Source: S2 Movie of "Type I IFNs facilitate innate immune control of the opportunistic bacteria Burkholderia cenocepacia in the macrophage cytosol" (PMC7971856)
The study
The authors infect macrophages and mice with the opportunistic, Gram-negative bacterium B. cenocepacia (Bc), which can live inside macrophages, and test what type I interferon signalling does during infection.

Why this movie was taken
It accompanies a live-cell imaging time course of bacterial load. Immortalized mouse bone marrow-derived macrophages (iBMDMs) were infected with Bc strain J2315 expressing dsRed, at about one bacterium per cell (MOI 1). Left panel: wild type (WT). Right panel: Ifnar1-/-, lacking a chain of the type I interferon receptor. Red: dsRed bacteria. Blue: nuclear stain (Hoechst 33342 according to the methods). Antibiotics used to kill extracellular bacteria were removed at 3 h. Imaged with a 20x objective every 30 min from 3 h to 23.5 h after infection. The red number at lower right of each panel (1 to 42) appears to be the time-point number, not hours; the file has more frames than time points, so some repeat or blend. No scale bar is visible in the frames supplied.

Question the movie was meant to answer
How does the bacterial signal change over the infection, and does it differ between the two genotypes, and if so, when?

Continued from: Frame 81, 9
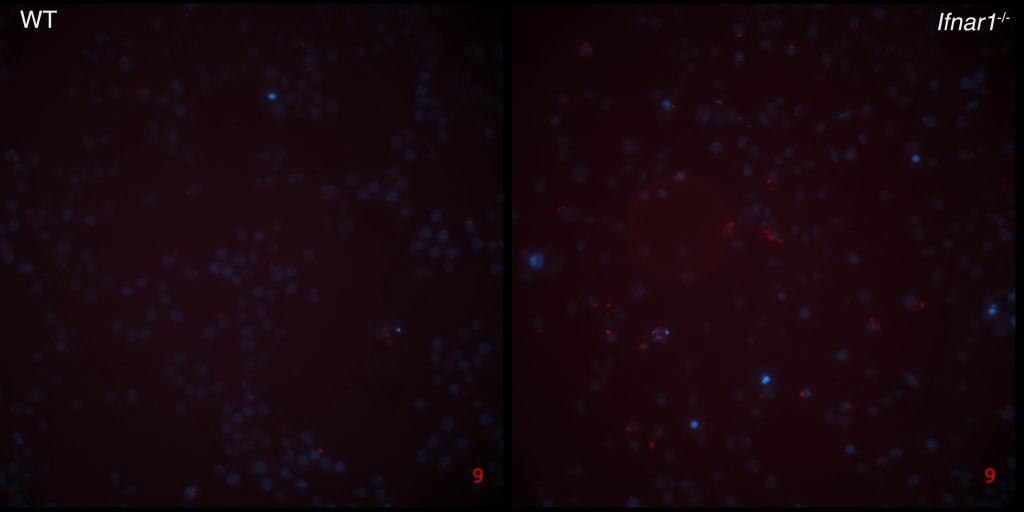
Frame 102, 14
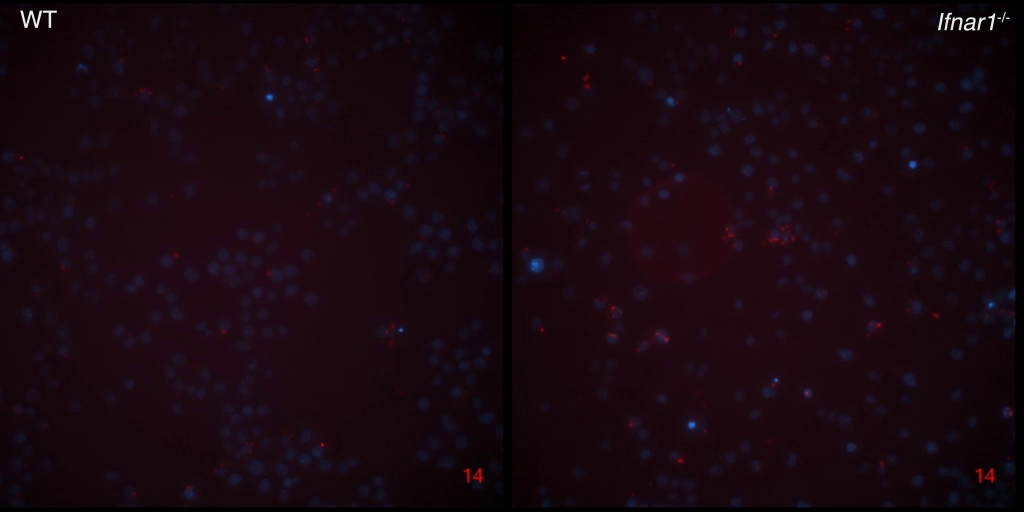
By 9.5 h bacteria are increasing in both genotypes, and the rise is easiest to see in Ifnar1-/- because it began with more. Since 7 h the dsRed signal above background has grown about 1.6-fold in Ifnar1-/- and 1.8-fold in WT, with little change in haze, so Ifnar1-/- still holds about three times as much. Beside the ring, dsRed has gone from a tight clump to more numerous puncta spread among several nuclei, and more puncta surround nuclei in the infected group below it. Gradual intracellular replication is probable, although dispersal, movement between cells or brighter dsRed could contribute. WT puncta are clearer but form no comparable clusters. The contrast is therefore in clustering and amount, and there is no sign yet that losing the interferon response speeds growth.

Cells still cycle in both genotypes. One Ifnar1-/- macrophage with no visible bacteria is in anaphase, with paired DNA bars where a large nucleus sat, and the two small WT bodies seen at 7 h became two evenly stained nuclei, as daughters would.

The lobed Ifnar1-/- nucleus became patchy around 8 h, then left only small bright bodies beside an infected cell, confirming death rather than mitosis. The "fragmented" nucleus containing dsRed now looks like a rounded nucleus rimmed by bacteria with a small DNA body alongside, probably a surviving macrophage beside, or carrying, debris.

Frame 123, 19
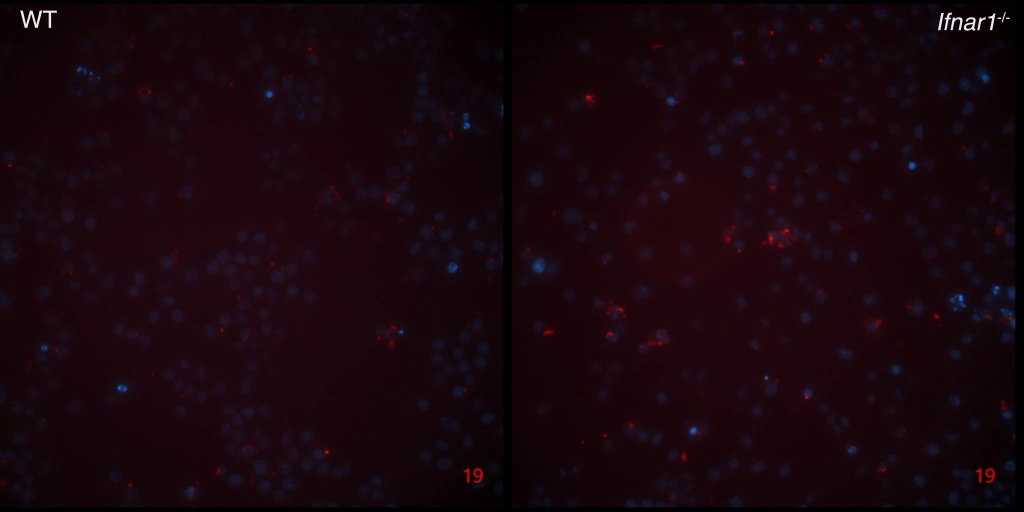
By 12 h, bacteria are probably replicating inside macrophages of both genotypes at a similar proportional rate. Over the last 2.5 h the dsRed signal rose about 1.75-fold in Ifnar1-/- and 1.9-fold in WT without a rise in background, so the absolute gap has widened while the ratio stays near three. In Ifnar1-/-, the group beside the ring has about doubled and the group below it has grown by half, both around the same nuclei. Growth in place explains this better than new uptake, although brighter dsRed per bacterium could contribute. Not every bright spot is growth: near the top, separate puncta came together into one clump by 10 h, probably by movement. In WT, bacteria beside the small DNA body have more than doubled, and the scattered puncta elsewhere have also increased, but none has formed a large cluster.

Death is rising in both genotypes. Several new WT nuclei have condensed or fragmented. In Ifnar1-/-, one nucleus broke into many bright lumps by 11 h and a neighbour followed by 11.5–12 h, a pattern suggesting apoptosis. The most heavily loaded cells have not visibly fragmented, so high bacterial load alone does not predict which cells die.

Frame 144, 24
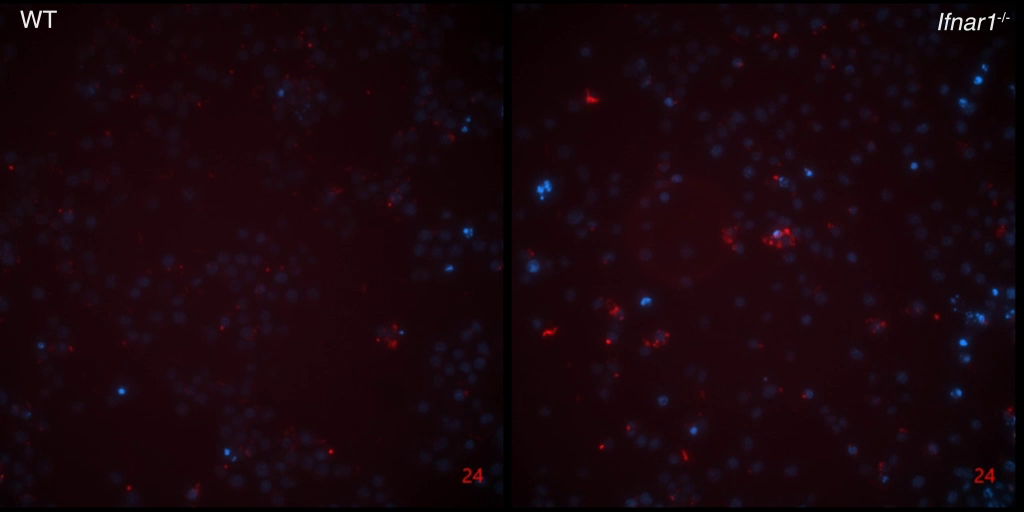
By 14.5 h, bacteria are still multiplying in both genotypes, by about 1.7-fold since 12 h in Ifnar1-/- and 1.8-fold in WT, and cell death has now reached the most heavily loaded Ifnar1-/- group. Beside the ring, dsRed has become brighter and denser around the same nuclei. A DNA body brightened among those bacteria from about 13.5 h and is now compact. This may be an infected host's nucleus condensing, or an engulfed dead neighbour, since dim nuclei remain around it. Growth is not uniform: the group below has gained about half, while two elongated patches have at least doubled. Each patch lies beside a dim, intact-looking nucleus, so they are probably packed bacteria in the outlying cytoplasm of living cells, though extracellular clumps are possible.

Death is spreading faster among Ifnar1-/- cells. One nucleus brightened, then broke into lumps within about an hour, as in apoptosis; several more are bright near the far edge. Many lack visible dsRed, so secreted signals, stress or undetected bacteria could contribute. WT also has new fragmented nuclei. WT bacteria have doubled beside the small DNA body and risen almost as much across the rest of the field, but still as small puncta.

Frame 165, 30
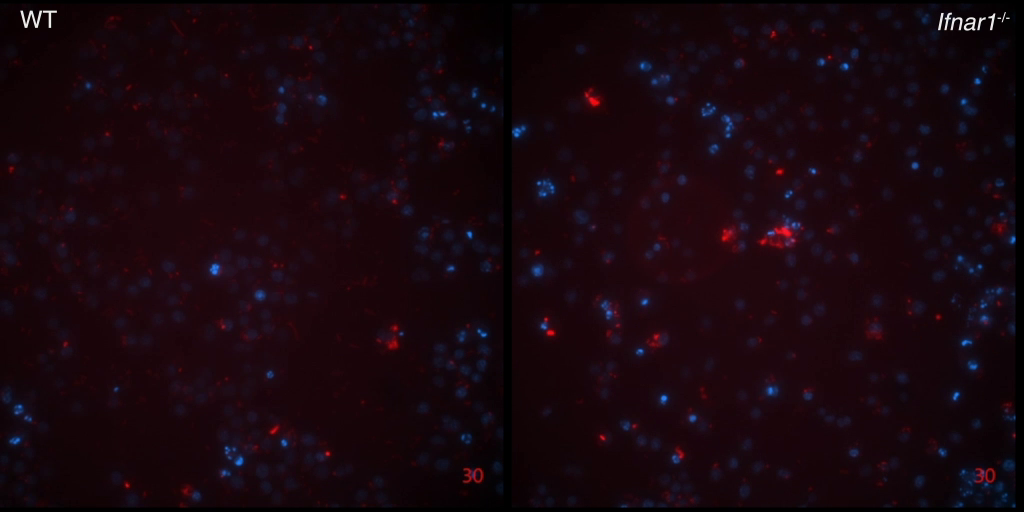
By 17.5 h, nuclear breakup has spread through both genotypes, and some heavily infected Ifnar1-/- macrophages are dying with it. DNA among the bacteria beside the ring split from one compact body into several, and a nucleus in the group below fragmented among its puncta by about 16 h. The dim nucleus beside one elongated patch condensed at about 15.5–16 h, and the patch then parted into two clumps around it, probably as the host died. Bacteria persist at all these sites, so host death has not visibly cleared them. Near the top, one Ifnar1-/- nucleus became beaded from 15 h, an adjacent one by 16–16.5 h, and a third has brightened. Beading suggests apoptosis; few bacteria lie beside them, so local signals or shared stress may contribute.

WT bacteria are now increasing faster in proportion, about 2.5-fold since 14.5 h against 1.7-fold in Ifnar1-/-. The ratio has fallen to about two, and WT has at least as many separate puncta. The focus beside the small DNA body has doubled, probably by replication. A bright patch elsewhere appeared within one half hour at 16 h, too fast for growth, so bacteria probably arrived or came into focus before brightening further. Faint rods between WT nuclei could lie in spread cytoplasm or outside cells.

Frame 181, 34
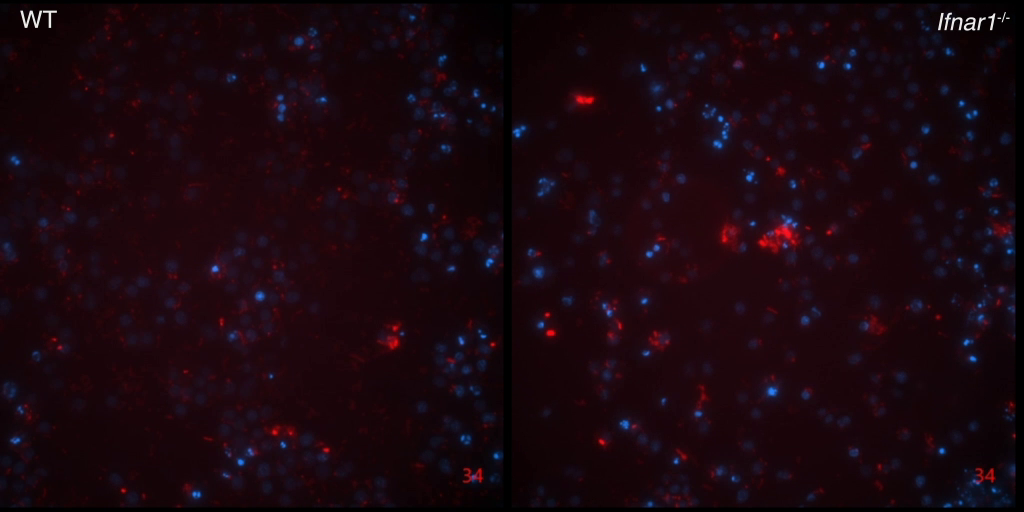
By 19.5 h the infection is widening in both genotypes. Small dsRed puncta are more numerous between and beside nuclei, and in WT one bright patch became two by 18.5 h, then a short row. Signal has risen about twofold in WT and 1.6-fold in Ifnar1-/- in two hours, so the load gap persists but is shrinking in proportion. In Ifnar1-/-, more than half the nuclei now have dsRed beside them, far more than chance overlap predicts; in WT about 40% do, only modestly above chance, because many puncta and rods lie away from nuclei. Released bacteria taken up by neighbours could explain the spread: in other work *B. cenocepacia* escaped dead macrophages and infected neighbouring ones (PMC3296584). With antibiotic gone, extracellular growth is also possible, especially for the WT rods, and no transfer is directly visible.

One short Ifnar1-/- rod beside a dim nucleus has doubled in length and brightened, a direct hint of bacterial growth in place. The main Ifnar1-/- focus beside the ring and the dense WT focus both grew by about half. A dense Ifnar1-/- clump rounded up by 18.5 h, then became a bar, so its shape reflects packing as well as growth.

Death continues: the brightened third nucleus beside the beaded Ifnar1-/- pair collapsed into a compact, lobed mass by about 18 h, and another condensed nearby. WT also gained condensed nuclei, many without obvious bacteria.

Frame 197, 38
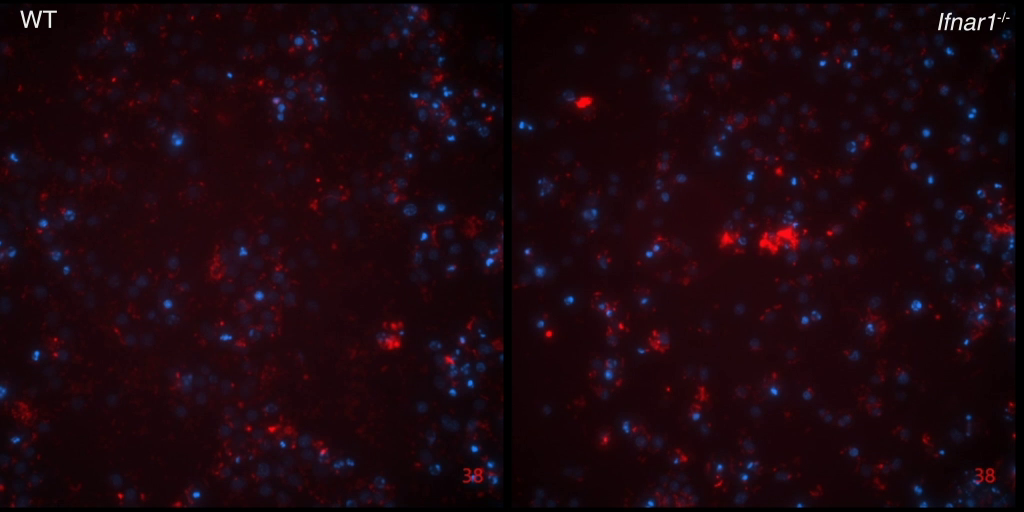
By 21.5 h, WT bacteria have doubled again in two hours while Ifnar1-/- rose about 1.6-fold, so the load gap is narrowing, now about 1.3-fold, although the largest foci remain in Ifnar1-/-. WT puncta are more numerous and brighter, with new clusters around nuclei and among those near the earlier row, and many more lie between nuclei. Replication in many hosts and growth outside cells could both contribute. One bright, condensed WT nucleus shrank as dsRed gathered around it, and its DNA was gone by 21.5 h, leaving an oval of bacteria. This may be an infected host disintegrating, or bacteria around cleared debris. At the dense WT focus, the host-sized dim nucleus began to brighten unevenly from about 21 h, so this long-infected cell may be starting to die.

In Ifnar1-/-, the main focus beside the ring grew denser, but its neighbour drew into a tighter patch, so brightness there is partly packing. The growing rod reached about one and a half nuclear widths by 20.5 h, then separated into two or three pieces, probably a chain or filament of bacteria breaking up beside its nucleus. The beaded nuclei faded in steps from about 20.5 h, consistent with debris being cleared or detaching; the third beside them is still bright. The bar-shaped clump has a nucleus beside it that has become brighter and distinct.

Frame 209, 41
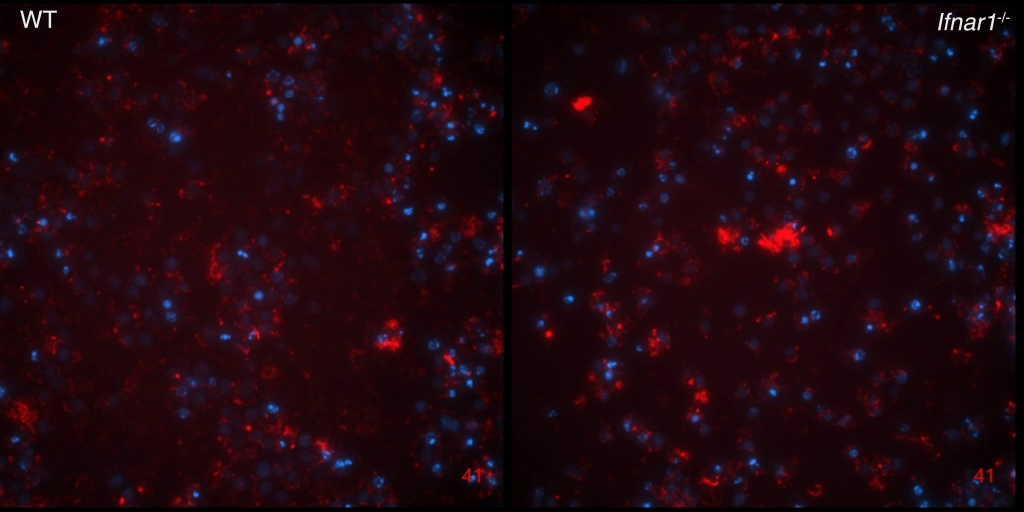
By 23 h, bacterial load is still rising in both genotypes, now at the same proportional rate: each field gained about half again in 1.5 h. The gap has therefore stopped narrowing, with Ifnar1-/- about 1.3 times higher and its largest foci still the brightest. In WT, dsRed has thickened into small clusters around more nuclei and between them, probably replication plus spread. Nothing here separates an interferon effect from the larger infection Ifnar1-/- began with.

Infected WT cells keep dying. At the dense WT focus, the dim nucleus that has had bacteria beside it since 3 h broke into bright lumps by about 22 h and is now compact, so this host held bacteria for most of the infection before its nucleus collapsed. Beside the row of clusters, another dim nucleus brightened from 21.5–22 h and is now compact. Apoptosis is possible for both; pyroptosis, a known death of macrophages infected with this species (PMC7534305), cannot be excluded. The brightest dsRed in the row then shifted toward neighbouring nuclei, more like movement or repacking than growth.

In Ifnar1-/-, the main foci beside the ring gained only about a fifth, while the rest of the field gained about two thirds as medium-sized clusters multiplied. The pieces of the earlier rod keep brightening beside their nucleus, and another short streak formed from about 22 h where two puncta flanked a nucleus.

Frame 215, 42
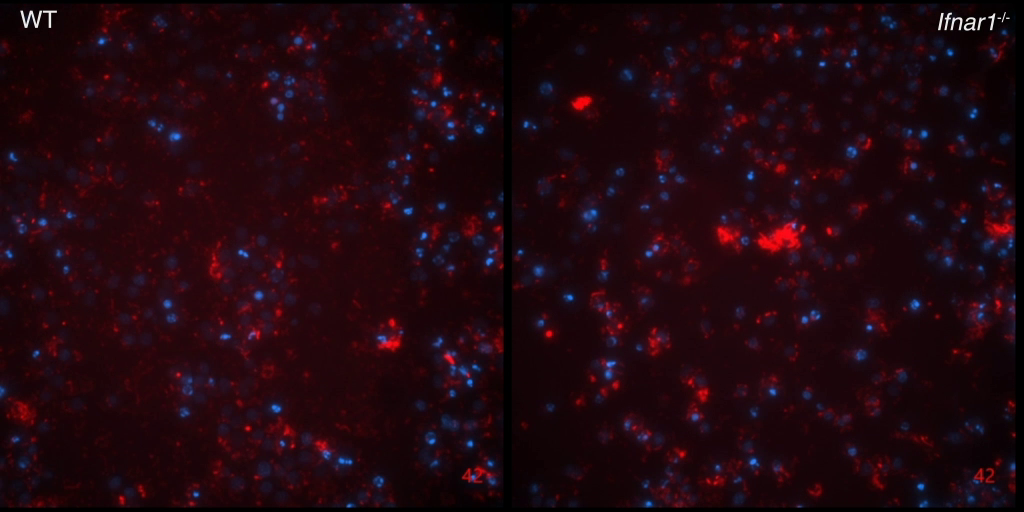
By 23.5 h bacteria are widespread in both genotypes and still increasing: in this last half hour dsRed signal rose about 17% in Ifnar1-/- and 8% in WT. In Ifnar1-/-, the largest foci beside the ring gained little, and most of the rise came from medium and small clusters elsewhere.

Host cells are still dying. In the infected WT group with the bright dsRed streak, a round, bright-rimmed nucleus has collapsed into a small irregular body, probably chromatin condensation in a dying cell. At the dense WT focus, the upper bacteria have drawn into a tight spot while the lower patch stays beside the collapsed nucleus, which suggests repacking in a dying host more than replication. Bright condensed DNA bodies are now at least as numerous in WT as in Ifnar1-/-, where their number has changed little since about 18–19 h.

Overall, bacterial signal rose about 60-fold in Ifnar1-/- and at least as much in WT. Ifnar1-/- carried about two to three times more from the start, kept that ratio to about 14.5 h, then lost part of it as WT grew faster between about 15 and 21.5 h. Higher load without interferon signalling is what a restraining role would give, but here unequal starting infection explains much of it, and cell death, spread and single fields leave the rest unproven.

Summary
Macrophages take up *B. cenocepacia* and, in general, sense it and release type I interferon, which acts through IFNAR1 to switch on antimicrobial genes. Ifnar1-/- cells cannot respond to it. At 3 h both populations carried sparse dsRed puncta, about twice as many in Ifnar1-/-. From 3 to about 7 h load changed little; puncta mostly moved with, or around, their host nuclei, and a few cells of both genotypes divided by 9.5 h. From about 8–9.5 h bacteria increased in both genotypes at similar proportional rates. In Ifnar1-/- they packed into a few dense groups around the same nuclei, while most WT bacteria stayed as small puncta apart from one growing focus. From about 15 h WT rose faster, and by 19.5 h puncta were spread through both fields, in WT often between nuclei. Nuclear condensation and fragmentation rose from about 12 h, earlier in Ifnar1-/-, where it levelled off after about 18–19 h while WT caught up by the end. Bacteria persisted beside collapsing nuclei, so host death did not visibly clear them.

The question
The movie answers this partly. Bacterial signal is low and nearly flat to about 7 h, rises from about 8–9.5 h, and keeps rising to 23.5 h, about 60-fold in Ifnar1-/- and at least that in WT. Ifnar1-/- is higher throughout, and the visible gap widens in absolute terms from about 9.5 to 19.5 h (clocks 14–34). In proportion it does not widen: Ifnar1-/- holds about three times the WT signal at 9.5, 12 and 14.5 h, two times at 17.5 h and 1.3–1.4 times from 21.5 h (clock 38). By puncta number WT draws level by about 17 h (clocks 29–30), but dsRed beside nuclei stays commoner in Ifnar1-/- (about 80% against 60% of nuclei at the end). A restraining role for interferon signalling would fit the higher Ifnar1-/- load, but Ifnar1-/- also began with more bacteria and more condensed nuclei, and there is one field per genotype, so cause and effect size remain unproven. The study's other movie, of WT and Rnf31+/- RAW264.7 cells, shows the same slow start, starting difference and late narrowing, so late narrowing need not be specific to interferon.

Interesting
1. Some early infected sites became the largest foci. The clusters beside the ring and the WT focus beside the small DNA body already had bacteria at 3 h; the WT host nucleus there collapsed only after about 21 h. A few permissive hosts, or initial dose, may dominate total load. I am fairly confident of the pattern, not the cause. Test: track single cells with a membrane label and relate starting number to growth.

2. Many dying nuclei had no visible bacteria, and two adjacent Ifnar1-/- nuclei beaded about an hour apart, between 15 and 16.5 h. Secreted signals or shared stress could kill bystanders. Confidence is moderate for the first pattern and low for a signal. Test: uninfected controls, conditioned medium, caspase reporters, and cytokine or caspase blockade, distinguishing apoptosis from pyroptosis, which this species is known to trigger (PMC7534305).

3. The late WT rise may not be mainly intracellular. At 19.5 h about 40% of WT nuclei had dsRed beside them, against 28% expected by chance, while the Ifnar1-/- figures were 57% and 21%. Rods lay in nucleus-free areas, although macrophage cytoplasm can reach far. Spread from dead macrophages is known for this bacterium (PMC3296584). Confidence is moderate. Test: restore antibiotic at 16 h, stain extracellular bacteria, and add separately labelled uninfected macrophages as recipients.

4. One Ifnar1-/- rod beside a single nucleus lengthened about threefold from 17 to 20.5 h, then separated into pieces that kept brightening. This is the clearest single example of bacterial growth, though a chain and a filament cannot be told apart. Test: higher magnification with a membrane or septum label.

